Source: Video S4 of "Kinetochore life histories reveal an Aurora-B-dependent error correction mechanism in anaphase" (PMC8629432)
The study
The authors film dividing human hTERT-RPE1 cells (non-transformed, near-diploid) by lattice light-sheet microscopy, track kinetochores in 3D from late prometaphase/metaphase into late anaphase, and ask how the behaviour of individual kinetochores relates to how their chromosomes segregate.

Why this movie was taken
It is one of the example cells used to follow a single sister kinetochore pair over time. Kinetochores appear as white spots: one allele of the outer kinetochore protein NDC80 is tagged with eGFP at its own locus. Microtubules, spindle poles and DNA are not labelled. Red marks annotate one kinetochore (K2 if this is Video S4) and its sister. Single panel, maximum-intensity Z-projection; each volume has 93 planes 307 nm apart, acquired every 4.7 s. No clock or scale bar is visible in the first and last frames. The treatment of this cell is not stated (the set pools DMSO controls and cells released from a 2 h or 4 h nocodazole arrest).

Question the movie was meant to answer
How do the two marked sister kinetochores move and look over the course of the film, compared with each other and with the unmarked kinetochores?

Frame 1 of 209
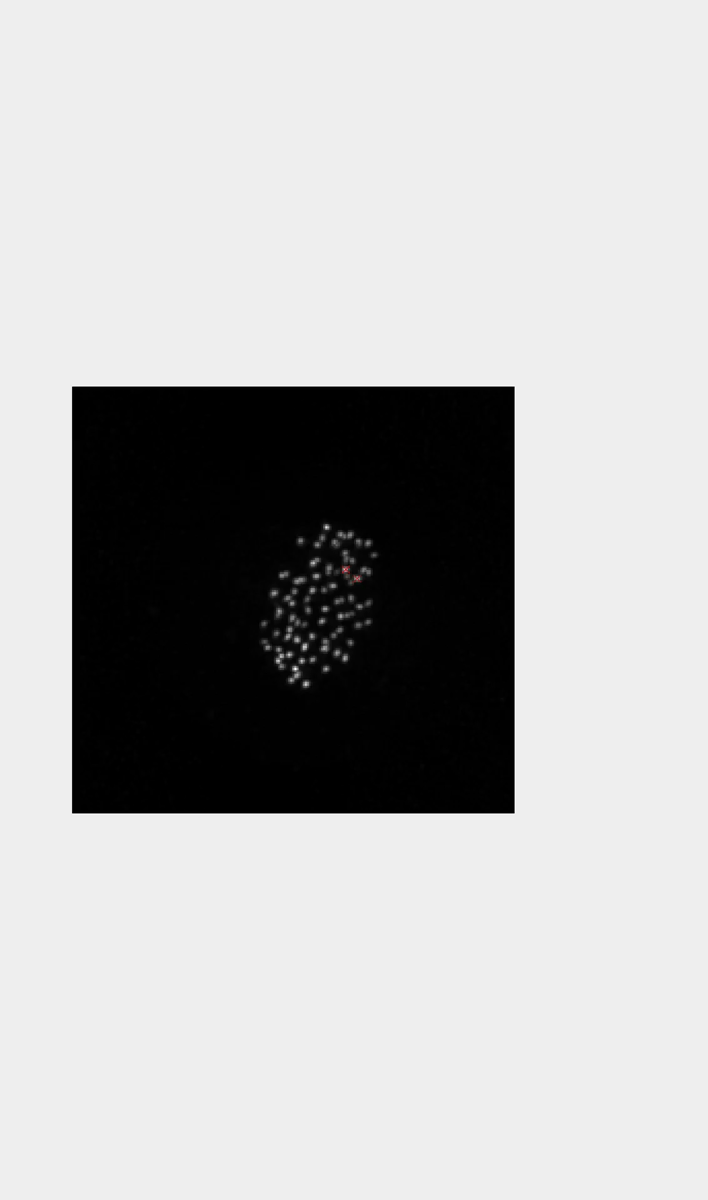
This human RPE1 cell is holding its duplicated chromosomes in a single group before anaphase, with the sisters still joined. A near-diploid cell should carry about 46 chromosomes, hence 92 kinetochores, and the several dozen separate NDC80-eGFP spots fit that number, allowing for overlap in projection. NDC80 belongs to the outer-kinetochore complex that grips microtubule ends. Normally, sister kinetochores bind microtubules from opposite poles, and cohesin resists the pull, so the pair is stretched and oscillates about the spindle equator. Once every kinetochore is attached, the checkpoint is satisfied, separase cleaves cohesin, and shortening kinetochore fibres draw the sisters apart. A kinetochore bound to both poles (merotelic) can escape the checkpoint and lag, so following one pair tests how its motion relates to its segregation.

Here the kinetochores form one oval cloud with no split into two sets, which fits late prometaphase or metaphase. The cloud is broad rather than a thin band, probably because the plate is tilted to the viewing axis, though incomplete alignment would look similar. The marked sisters lie within it toward one end, close together but resolved, as expected for a cohesin-linked pair. Spindle poles are unlabelled, so their attachment state cannot be read from this frame.

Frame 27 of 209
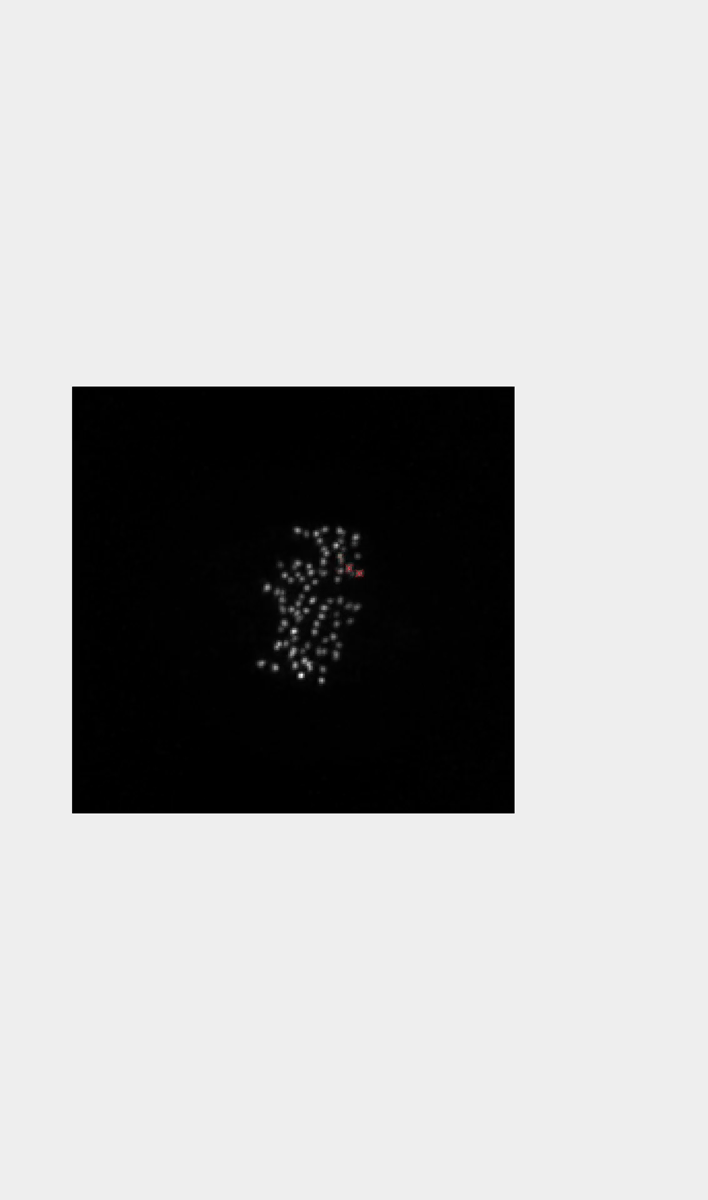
The cell is still holding its sisters together, and over about two minutes (26 intervals of 4.7 s) its kinetochores become arranged in a slightly narrower, straighter-sided band with no split into two sets. Either the last chromosomes are congressing or the spindle is rolling so that the plate is seen more edge-on. The long axis of the whole group also swings by roughly 7 degrees, which favours some spindle rotation, but a projection without labelled poles cannot exclude congression.

The marked sisters oscillate as a unit, staying close but resolved. They move outward, reverse and travel well into the band by about 1.1 min, then run outward again to its face by about 1.7 min and begin to slip back. The two outward peaks are about 75 s apart and the last run covers nearly twice the sister spacing, while the centre of the group drifts smoothly, so this is the pair's own movement. RPE1 sister pairs elsewhere oscillate with a period near 84 s (PMC12935310), driven by one fibre shortening while the other grows. The pair's axis lies roughly across the band, which suits bi-orientation. None of this reveals a merotelic attachment, and neither sister yet behaves distinctly from the other.

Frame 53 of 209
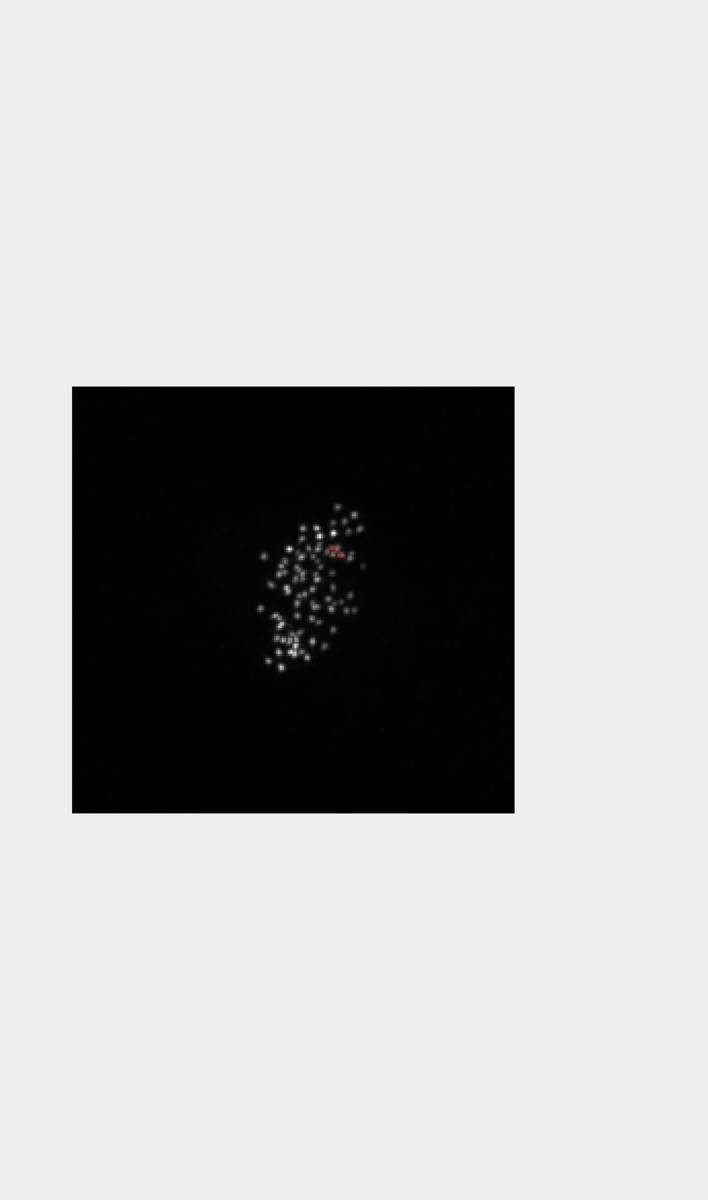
The cell is still in metaphase or late prometaphase, about four minutes into the film. Cohesin is evidently still holding sisters together, because the kinetochores remain one group with no split into two sets. The band's long axis now swings back a few degrees toward its first orientation, so the spindle appears to rock rather than turn steadily. The outline stays ragged, and the band narrows only slightly and briefly, with no lasting tightening that would point to congression.

The marked sisters move together from the face of the band back into it. The outer sister began at the edge, and now unmarked kinetochores lie beyond it. The return is uneven: an inward step for about 30 s, a drift back outward for about as long, then further inward movement. The spacing of successive reversals, 75 to 90 s, strengthens the reading of these movements as oscillation, probably as the leading sister's fibre shortens while the trailing one's grows. Their projected spacing dips by roughly a quarter during the last inward run, as slackening centromeric chromatin would do, although overlap of the marks limits that reading. Their axis still crosses the band, which fits bi-orientation, but a merotelic attachment could look the same.

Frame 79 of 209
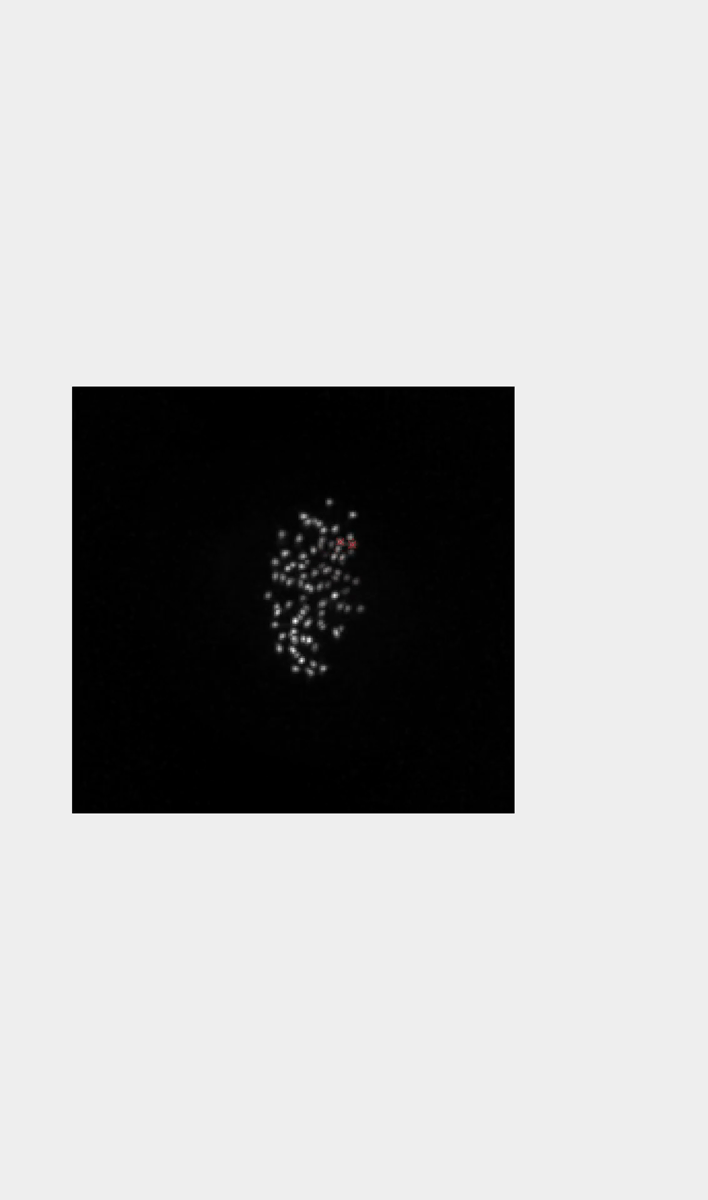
The cell remains in metaphase or late prometaphase, about six minutes into the film. Its kinetochores are still one group, so anaphase has not begun and sister cohesion evidently holds. The spindle probably keeps rocking: the band's long axis reverses again and swings about 8 degrees the other way, and the axis of the marked pair turns in the same direction, staying roughly across the band.

The marked sisters separate slightly in the first 20 to 40 s, then keep a fairly steady spacing. That suits stretched, cohesin-linked chromatin between opposing pulls, although a change of tilt in depth could look the same. For more than a minute the pair hardly moves across the band, so its earlier rhythm has weakened. It then shifts together toward the face it visited before, peaking at about 5.8 min with no unmarked kinetochore clearly beyond the outer sister at that level, and edges back. This move opposes the swing of that end of the band, so in-plane rotation alone does not explain it. A further oscillation excursion is likely, with the outer sister leading. Neither sister stands apart from its neighbours, and a merotelic attachment remains undetermined.

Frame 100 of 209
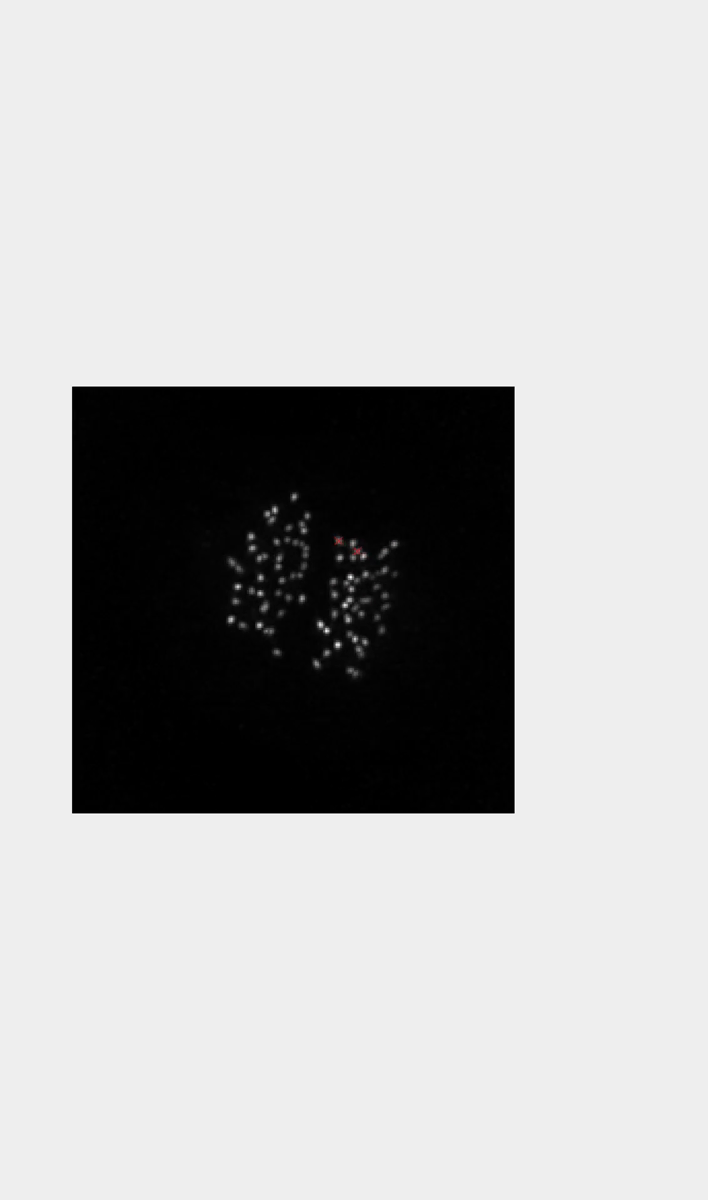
The cell has entered anaphase, so the checkpoint has evidently been satisfied and separase has probably cut cohesin across the chromosomes. The kinetochores stay in one group for roughly the first 45 s. They then spread across the band, and by about 7.8 min a clear gap divides them into two sets, as expected when kinetochore fibres shorten and the spindle elongates.

The marked pair departs from this pattern. Its sisters move apart by roughly half their former spacing at anaphase onset, then stop separating while the two sets continue to diverge. Both remain on the same side of the gap, with the inner sister at the trailing edge of its set, nearly stationary. That inner sister would be expected to cross to the other set, so it is lagging. A merotelic attachment, with opposing pulls cancelling out, is the likeliest cause, although residual linkage between sister chromatids or attachment to the same pole could look similar. Its final destination is not yet decided.

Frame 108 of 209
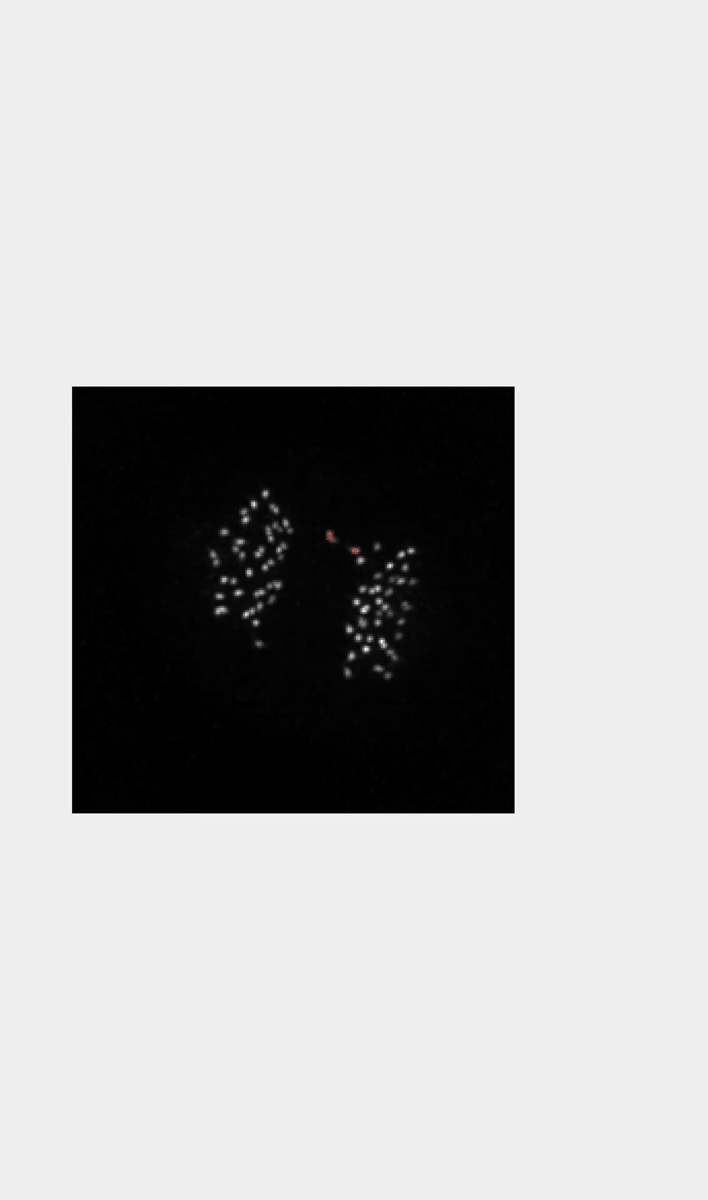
The cell is in mid-anaphase, with kinetochore-fibre shortening and spindle elongation probably together carrying the two sets apart. Over about 38 s the gap between them roughly doubles, and unmarked stragglers at the far end of the pair's set largely catch up.

The inner marked sister does not keep pace. It creeps toward the opposite set, covering about a third of the distance that set travels, and now sits alone in the gap. Its partner barely moves, so its own set leaves it at the trailing edge. The sisters' spacing therefore widens by only about a third while the gap doubles. The inner sister's slow movement in the correct direction makes attachment to the same pole alone less likely. Opposing merotelic pulls on it still fit best, and its spot is drawn out toward its partner late in the interval, as stretching would produce, although the mark partly hides it. The partner's stalling suggests a shared restraint, perhaps residual linkage between the sister chromatids, or its own attachment error.

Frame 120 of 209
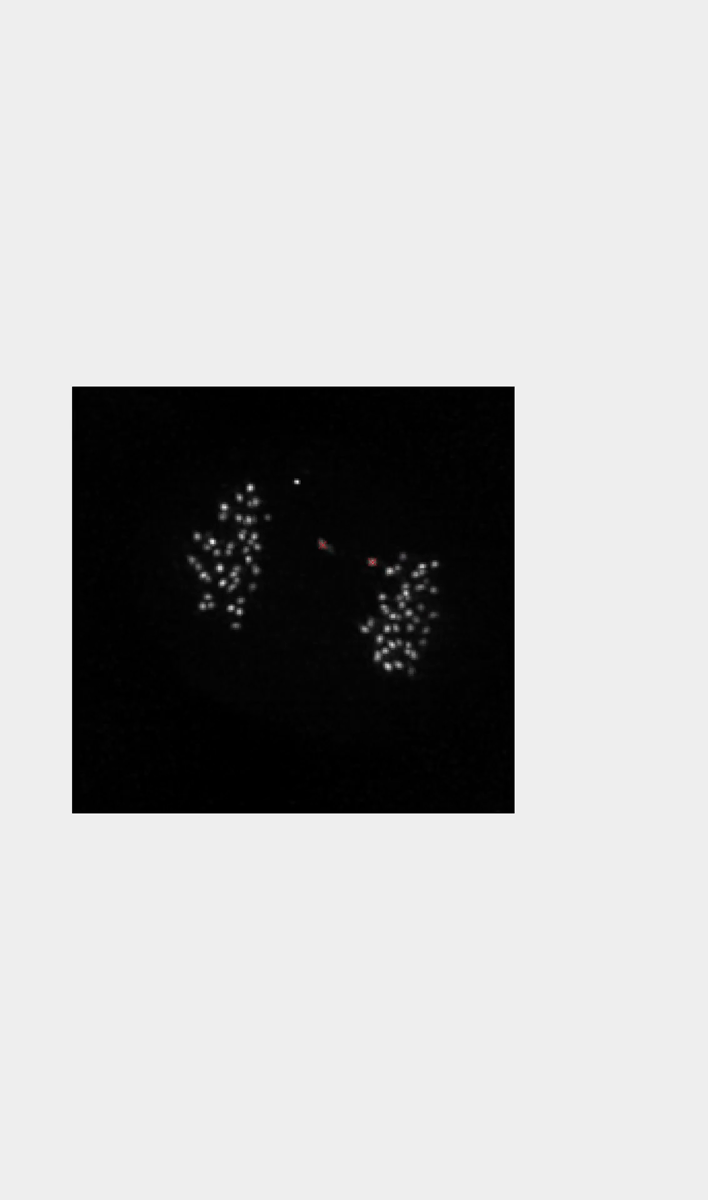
The two sisters are now behaving differently: the partner has resumed poleward movement while the inner sister stays behind as the laggard. Over about 56 s the cell's two main sets keep separating, and an unmarked straggler trailing the opposite set largely closes up. The sisters' spacing barely changes for about 20 s, then rises steadily to almost double.

Most of that increase comes from the partner, which now nearly matches its own set's pace. Either residual chromatid linkage gave way or an attachment error on the partner was resolved. The inner sister does not speed up when the partner leaves, and it advances only about a fifth as far as the set it should join. Linkage alone is therefore a weaker explanation for its lag. Its NDC80 signal now has a faint tail pointing back toward the partner, as expected if merotelic microtubules from both poles are stretching it. A bright point near the opposite set appears only in the last frame, so I do not count it as another laggard.

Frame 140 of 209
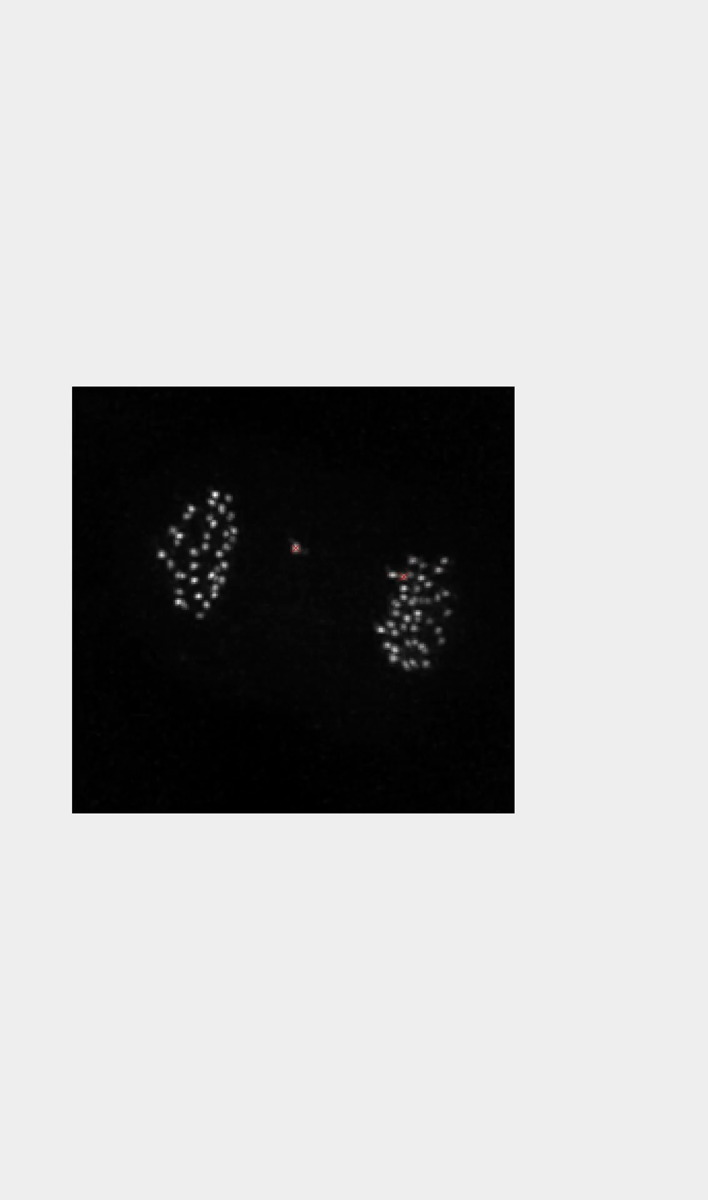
The lagging sister has started to move with the set it should join, so the pull toward the correct pole is probably beginning to win. Over about 94 s it covers roughly half the set's distance in the first half, then matches or slightly exceeds the set's pace. It has not yet closed the gap. Its NDC80 tail toward the partner persists early and is much weaker later, while the main spot brightens, as expected if a stretched kinetochore is recoiling because microtubules from the wrong pole are releasing or lengthening with less resistance. The mark obscures its shape. Spindle elongation and some whole-spindle drift probably also carry it, because the partner's set slows almost to a stop while the other continues.

The partner keeps moving poleward as its own set slows, and sister spacing roughly doubles. It closes on an unmarked neighbour, and in projection the two overlap for about 20 s. Afterward the marked kinetochore is the inner of the two, with the unmarked one trailing. Either the partner has overtaken its neighbour or the annotation has passed from one to the other. In both cases the partner has reached its own set, at least at its trailing edge, so the remaining error lies mainly with the laggard. The bright point near the opposite set disappears at once, so it was not a second laggard.

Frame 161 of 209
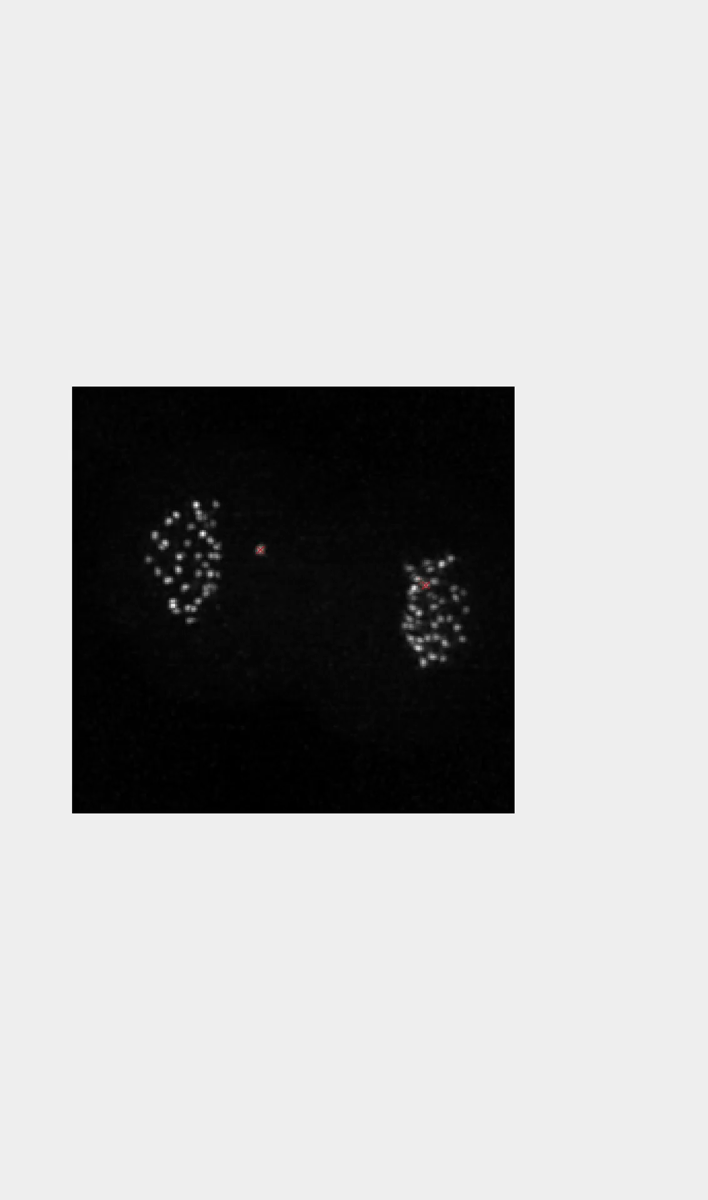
The lagging sister is now clearly gaining on the set it should join, so the correct pole's pull is probably winning. It outpaces that set from the start, covering nearly twice its distance in the first 30 s or so. Afterward the laggard slows a little while the set slows much more, so over about 99 s it travels nearly three times as far and closes about a third of the gap. The gain therefore comes from sustained movement rather than a sudden release. Its NDC80 tail is intermittently faint and no longer clear at the end, which suits weakening merotelic tension, although the mark hides much of the spot.

The kinetochore marked as the partner moves somewhat faster than its set and ends deeper among its kinetochores. It passes very close to neighbours, so its exact identity is uncertain, but every candidate lies in the same set, and this sister's segregation looks correct. The two sets move apart by a further 15% or so in opposite directions, probably mainly by spindle elongation. With the partner's set moving again, whole-spindle drift cannot explain the laggard's approach to its own set. It remains alone and has not yet rejoined.

